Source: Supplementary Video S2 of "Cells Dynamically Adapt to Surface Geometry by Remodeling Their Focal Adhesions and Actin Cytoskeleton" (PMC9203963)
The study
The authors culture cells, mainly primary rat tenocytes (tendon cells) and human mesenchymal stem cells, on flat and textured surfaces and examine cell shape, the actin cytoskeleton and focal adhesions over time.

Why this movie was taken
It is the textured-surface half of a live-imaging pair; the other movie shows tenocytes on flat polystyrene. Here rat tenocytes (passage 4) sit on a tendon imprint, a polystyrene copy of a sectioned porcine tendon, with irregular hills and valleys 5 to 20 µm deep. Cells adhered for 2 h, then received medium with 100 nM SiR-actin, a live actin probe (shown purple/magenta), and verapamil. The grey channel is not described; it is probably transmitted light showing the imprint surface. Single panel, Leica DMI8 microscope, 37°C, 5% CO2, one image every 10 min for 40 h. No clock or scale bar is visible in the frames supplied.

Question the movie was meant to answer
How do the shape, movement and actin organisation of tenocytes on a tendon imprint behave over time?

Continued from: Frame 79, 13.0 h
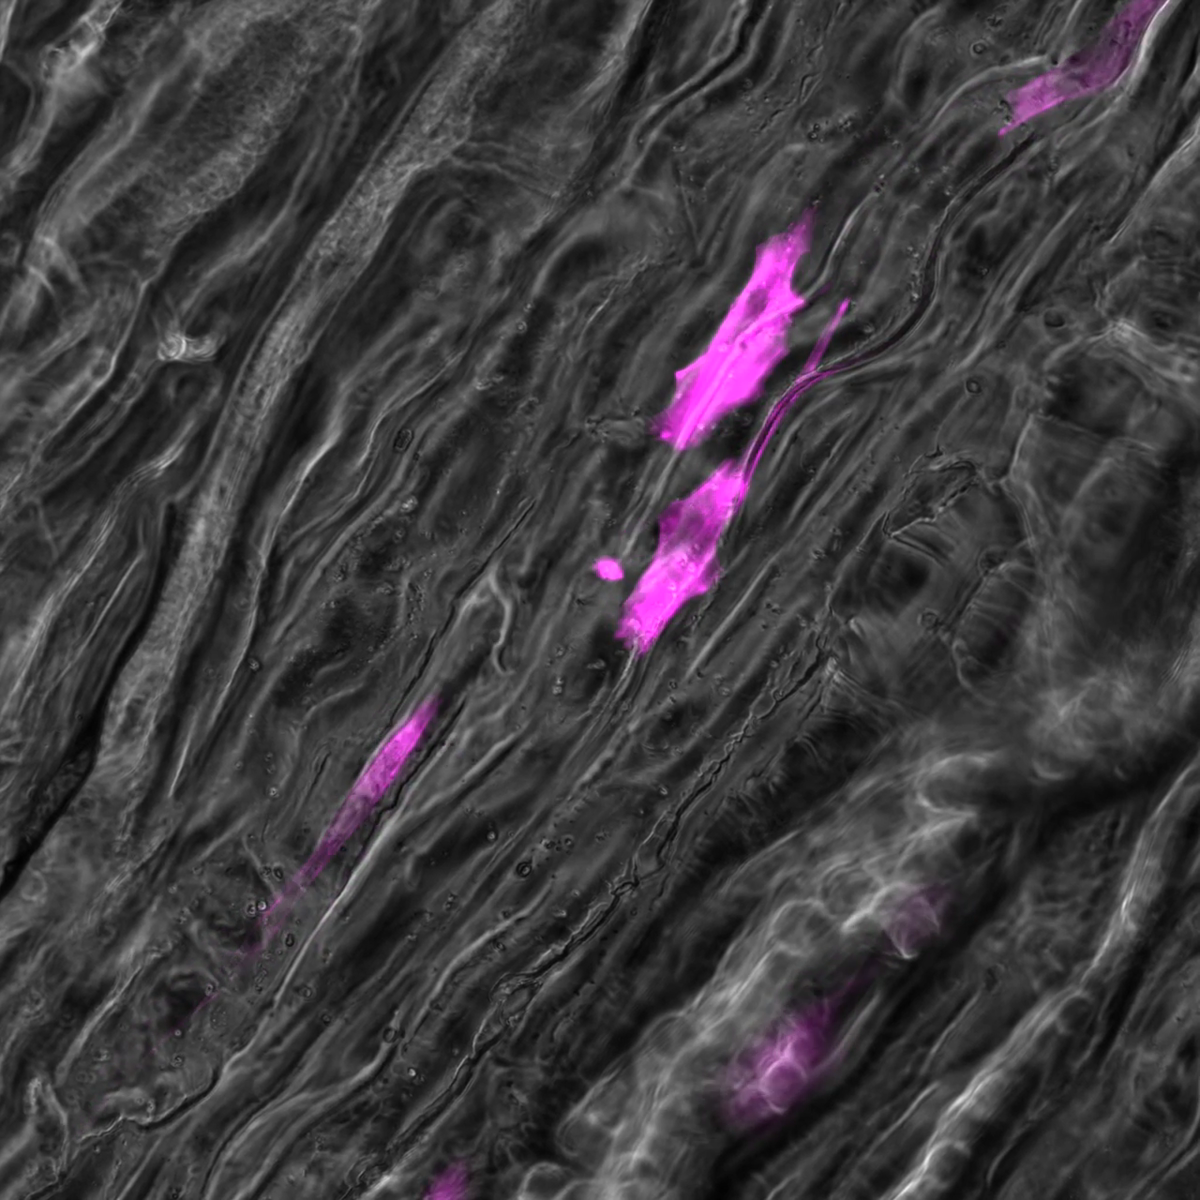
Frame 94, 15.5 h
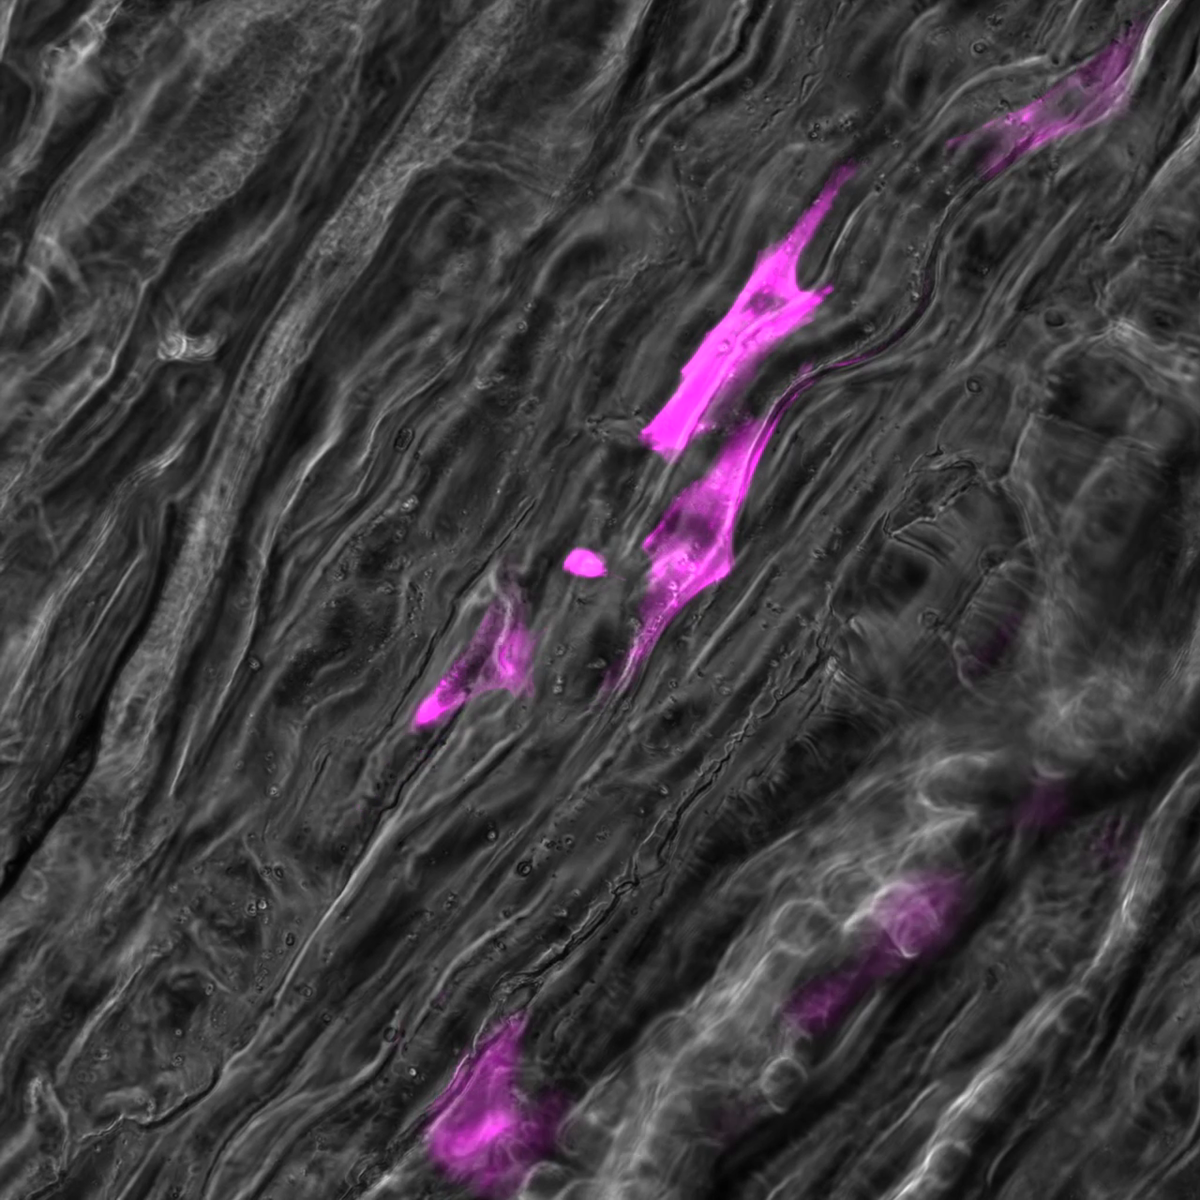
The lower-left tenocyte breaks off its persistent migration, then resumes it. Its front has pulled back by 13.3 h; it re-extends along the same ridges, and its bright rear has moved sharply forward by 14.7 h, probably after rear adhesions let go. On reaching a hooked fold, its front spreads into a lobed fan, suggesting that an interrupted groove loosens guidance.

The central cell gives up one anchor: the straight branch of its upper arm has detached by 14.3 h, leaving the curved one, while the body bulges sideways and its blunt lower front thins into a slender process down the groove. The detached body drifts slowly away and enlarges, which favours a membrane-bound fragment over inert debris.

The blurred cell rounds into a bright ball at 13.8–14.2 h, then dims and elongates, and by 15.2 h two bodies lie along the tall ridge. Mitotic rounding would fit, but a fainter spot already lay up the ridge beforehand and a bridge joins the two at 15.5 h, so division is unproven.

The realigned cell lengthens mainly by extending its pointed upper end, so that end is no longer just a lagging rear. The newcomer spreads broadly, with one point along a crease.

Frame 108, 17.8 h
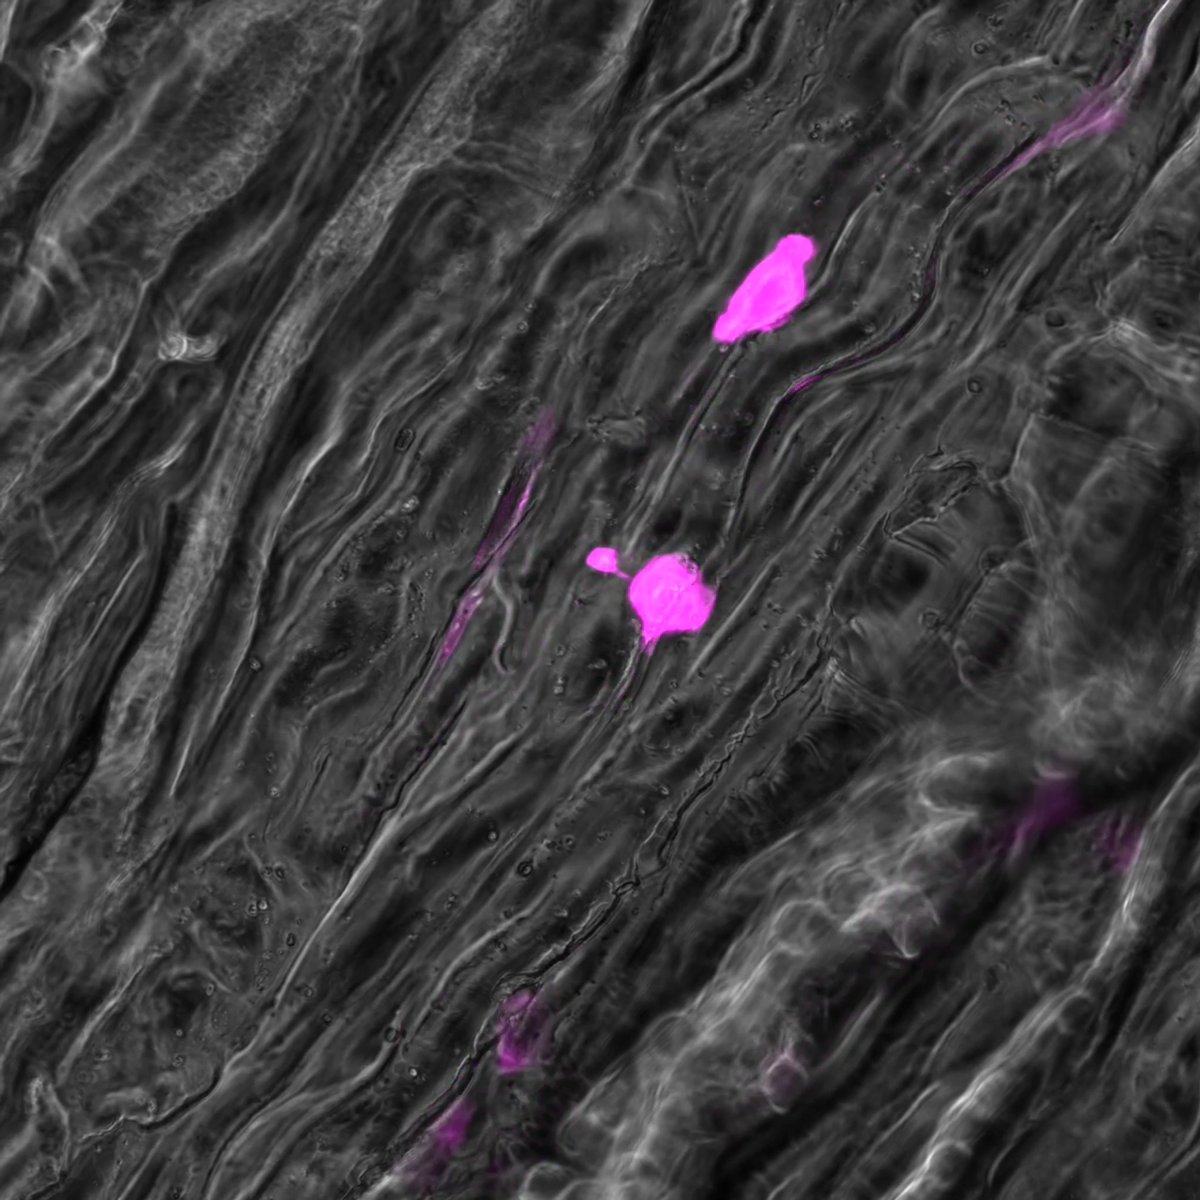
Tenocytes give up their spread, aligned shape within minutes, in at least one case probably to divide. The newcomer at the lower edge balls up by 17.0 h, elongates by 17.5 h, and by 17.8 h two separate bodies lie along the crease, fitting mitotic rounding, cleavage and respreading daughters, though no chromosomes are labelled to prove it.

The central and realigned cells keep long spindles until 17.5 h, then by 17.8 h become a bright ball and a compact oval. They may be entering mitosis, when adhesions weaken and the actomyosin cortex stiffens, but contraction or light stress could look similar. Their brightening partly reflects thickness. Actin traces left on the curved ridge are probably retraction fibres.

The "detached" body now joins the central cell by a thin strand, and beads bridged the gap from 16.3 h, so my fragment reading was probably wrong: it likely stayed tethered.

The lower-left cell lingers at the hooked fold, then stretches past it into a thin, aligned spindle, showing that lost guidance is recoverable.

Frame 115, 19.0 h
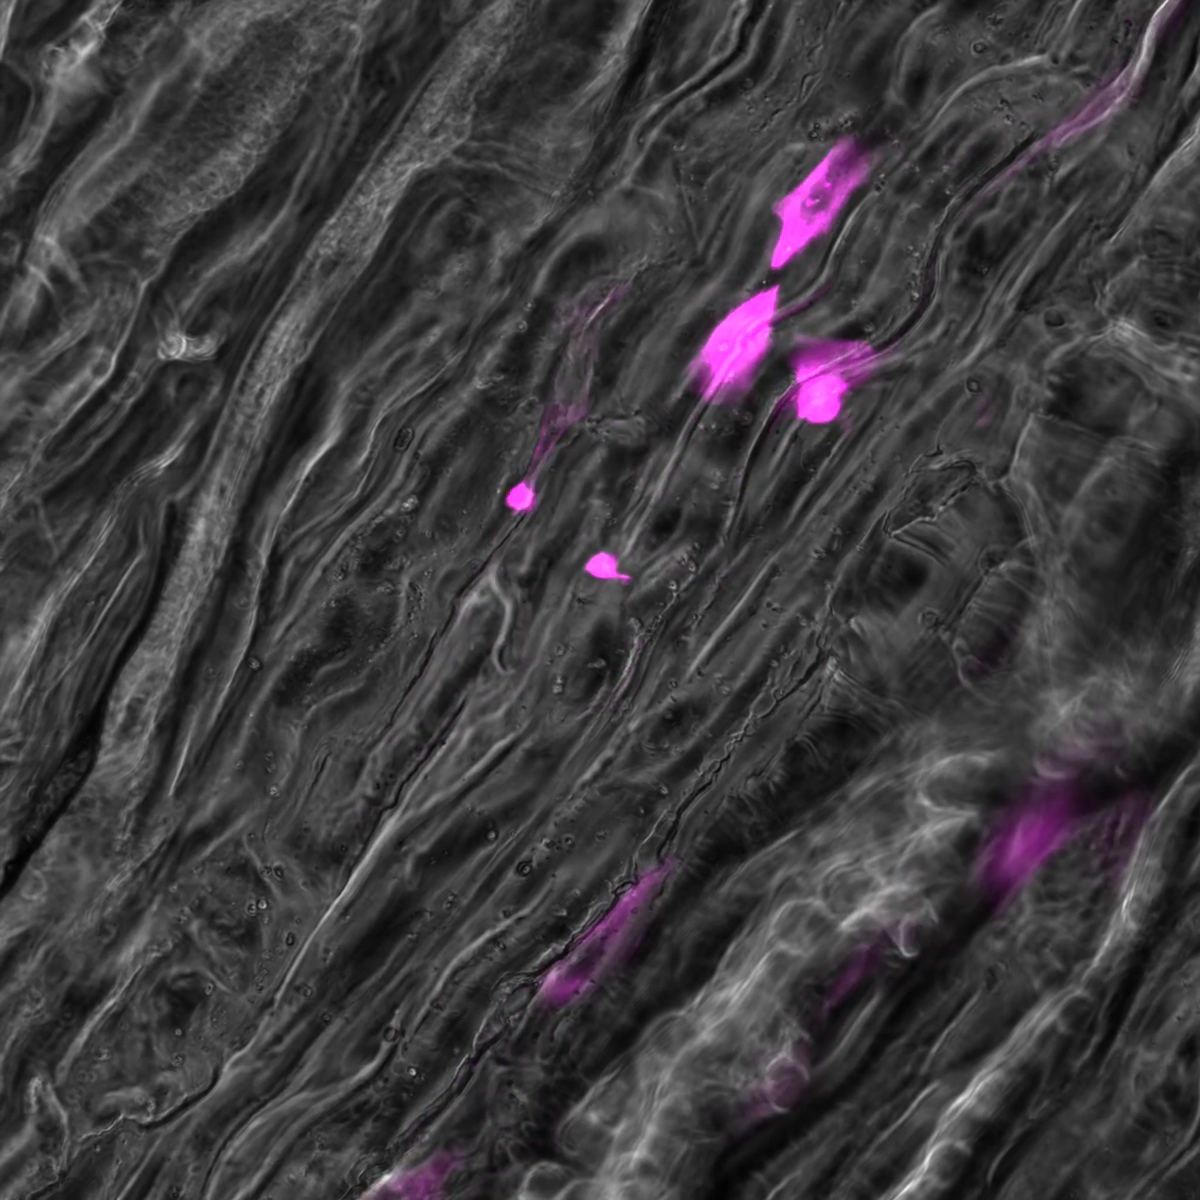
The realigned tenocyte appears to divide along the ridge axis, supporting the mitosis reading. Its compact body becomes two-lobed by 18.3 h, narrows at the waist and forms two tapered, still pointing-together bodies by 19.0 h, already respreading as probable daughters. Their separation along the relief suggests that the mother's aligned shape helped orient the division.

The central cell instead travels up the field as a loose ball, then respreads beside the actin traces on the curved ridge. Surviving retraction fibres may have reeled it back to its old anchor. Its two-lobed shape at 18.8 h leaves division possible but unproven. The small body stays behind with a stub of tether by 18.0 h, so it has become a fragment after all.

The lower-edge pair separates in opposite directions along the crease, the upper one elongating, as expected of daughters. The lower-left cell briefly fans sideways, then advances as its rear retracts into a bright bead, probably concentrated actin and thicker cytoplasm.

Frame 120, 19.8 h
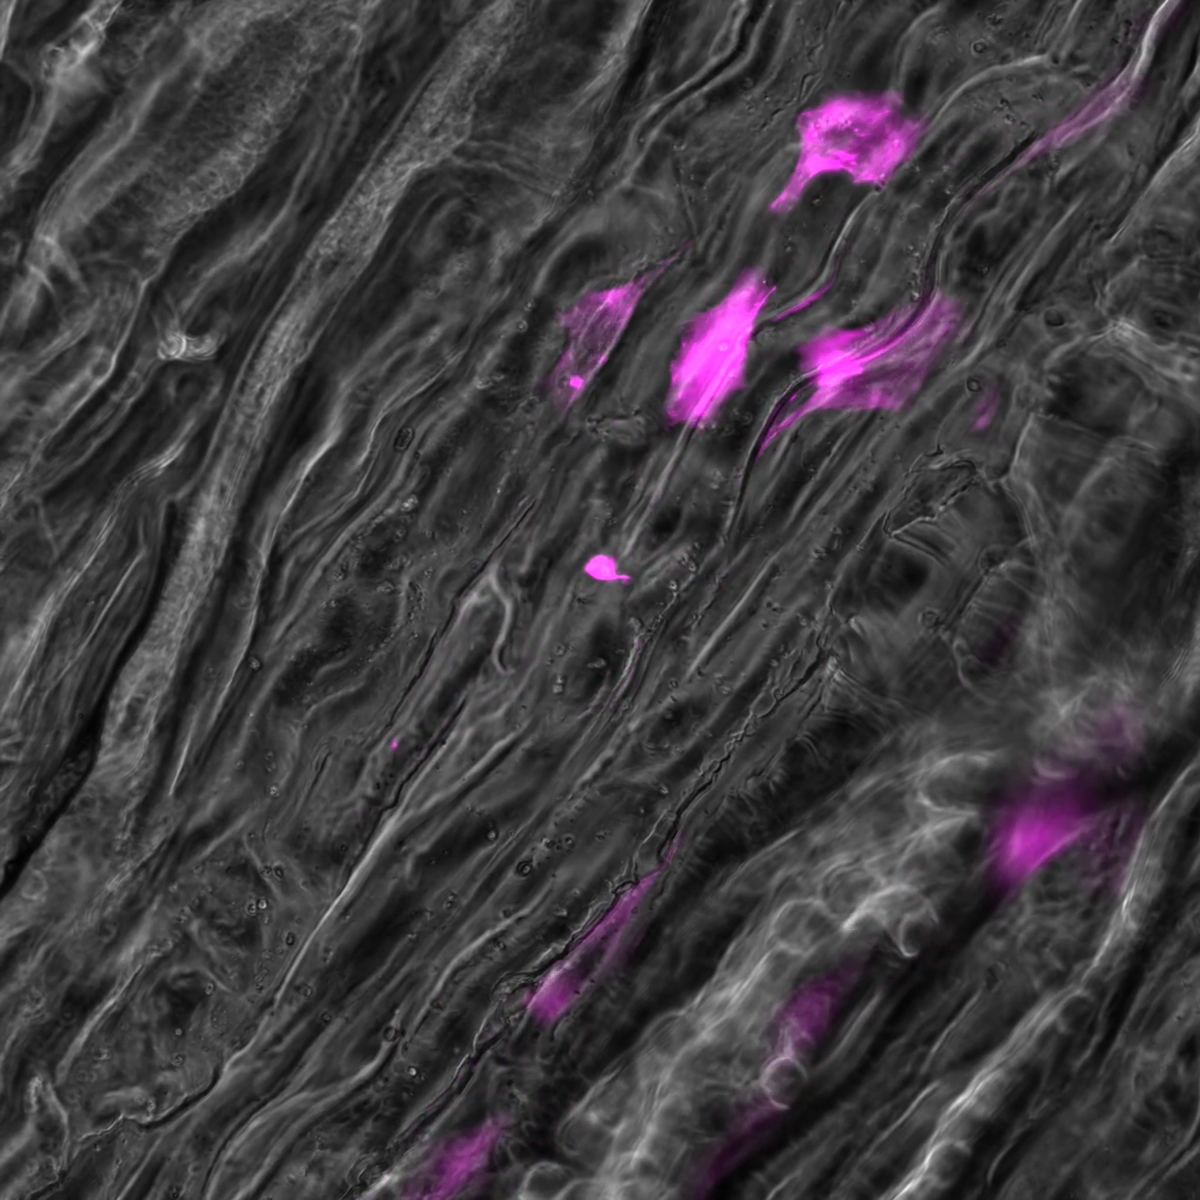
The probable daughters of the realigned tenocyte rebuild adhesion and polarity, but not identically. The upper one moves away and by 19.8 h flattens into a broad polygon, its thin tail still pointing toward its sister. The concave edge beside that tail suggests tension between anchored points. The lower one stays compact, widening and lengthening along the ridges. Division along the relief therefore does not ensure that both daughters respread aligned at once.

The central cell's ball flattens by 19.3 h into one continuous fan, making the division I left open unlikely. Actin streaks bend with the curved ridge, and a process grows down a groove, so bundles form along the local relief. The small body left behind stays put and inert, as expected of a fragment.

The lower-left migrant reels its bright rear bead steadily into its body, probably by actomyosin contraction, while its front extends a point up the relief. At the lower edge, the lower daughter turns back up the crease toward its sister.

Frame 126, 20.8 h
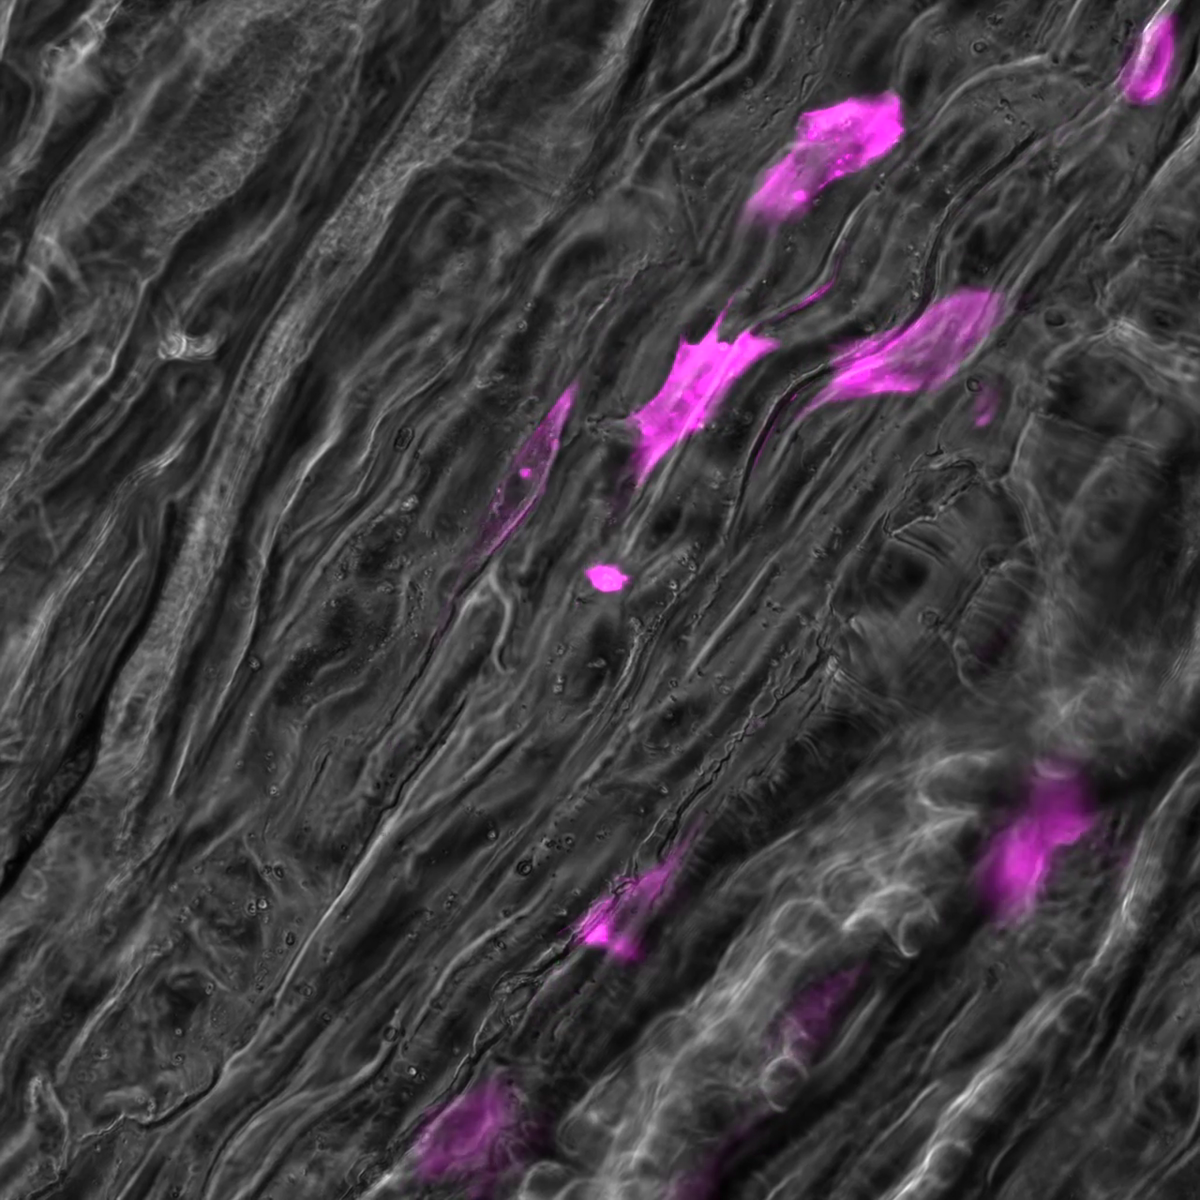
The lower-left migrant reverses its polarity. Its upper point retracts by about 20.2 h and the body shrinks to a short remnant by 20.3 h. A new front then runs down the groove, drawing the cell into a spindle by 20.8 h. The actin-rich bead that marked its rear now lies within the body, so polarity can switch while the ridge axis is kept.

Both probable daughters now align. The upper one turns its tail into a broad protrusion back toward its sister. The lower one advances down the relief while its rear stays pinned at several spikes, the concave edges between them suggesting actomyosin tension. The central cell gives up its process down the groove, leaving thin actin traces, and its fan condenses along the curved ridge with streaks parallel to its length.

The top cell contracts abruptly to an oval between 20.5 and 20.7 h. A second blurred cell, which brightened near the upper end of the tall ridge from about 19.0 h, compacts from 20.2 h, then re-elongates by 20.8 h; defocus leaves division unproven. The first blurred cell cannot be followed into it with certainty, since fainter signal remains on the ridge. This second cell is the blurred one followed from here.

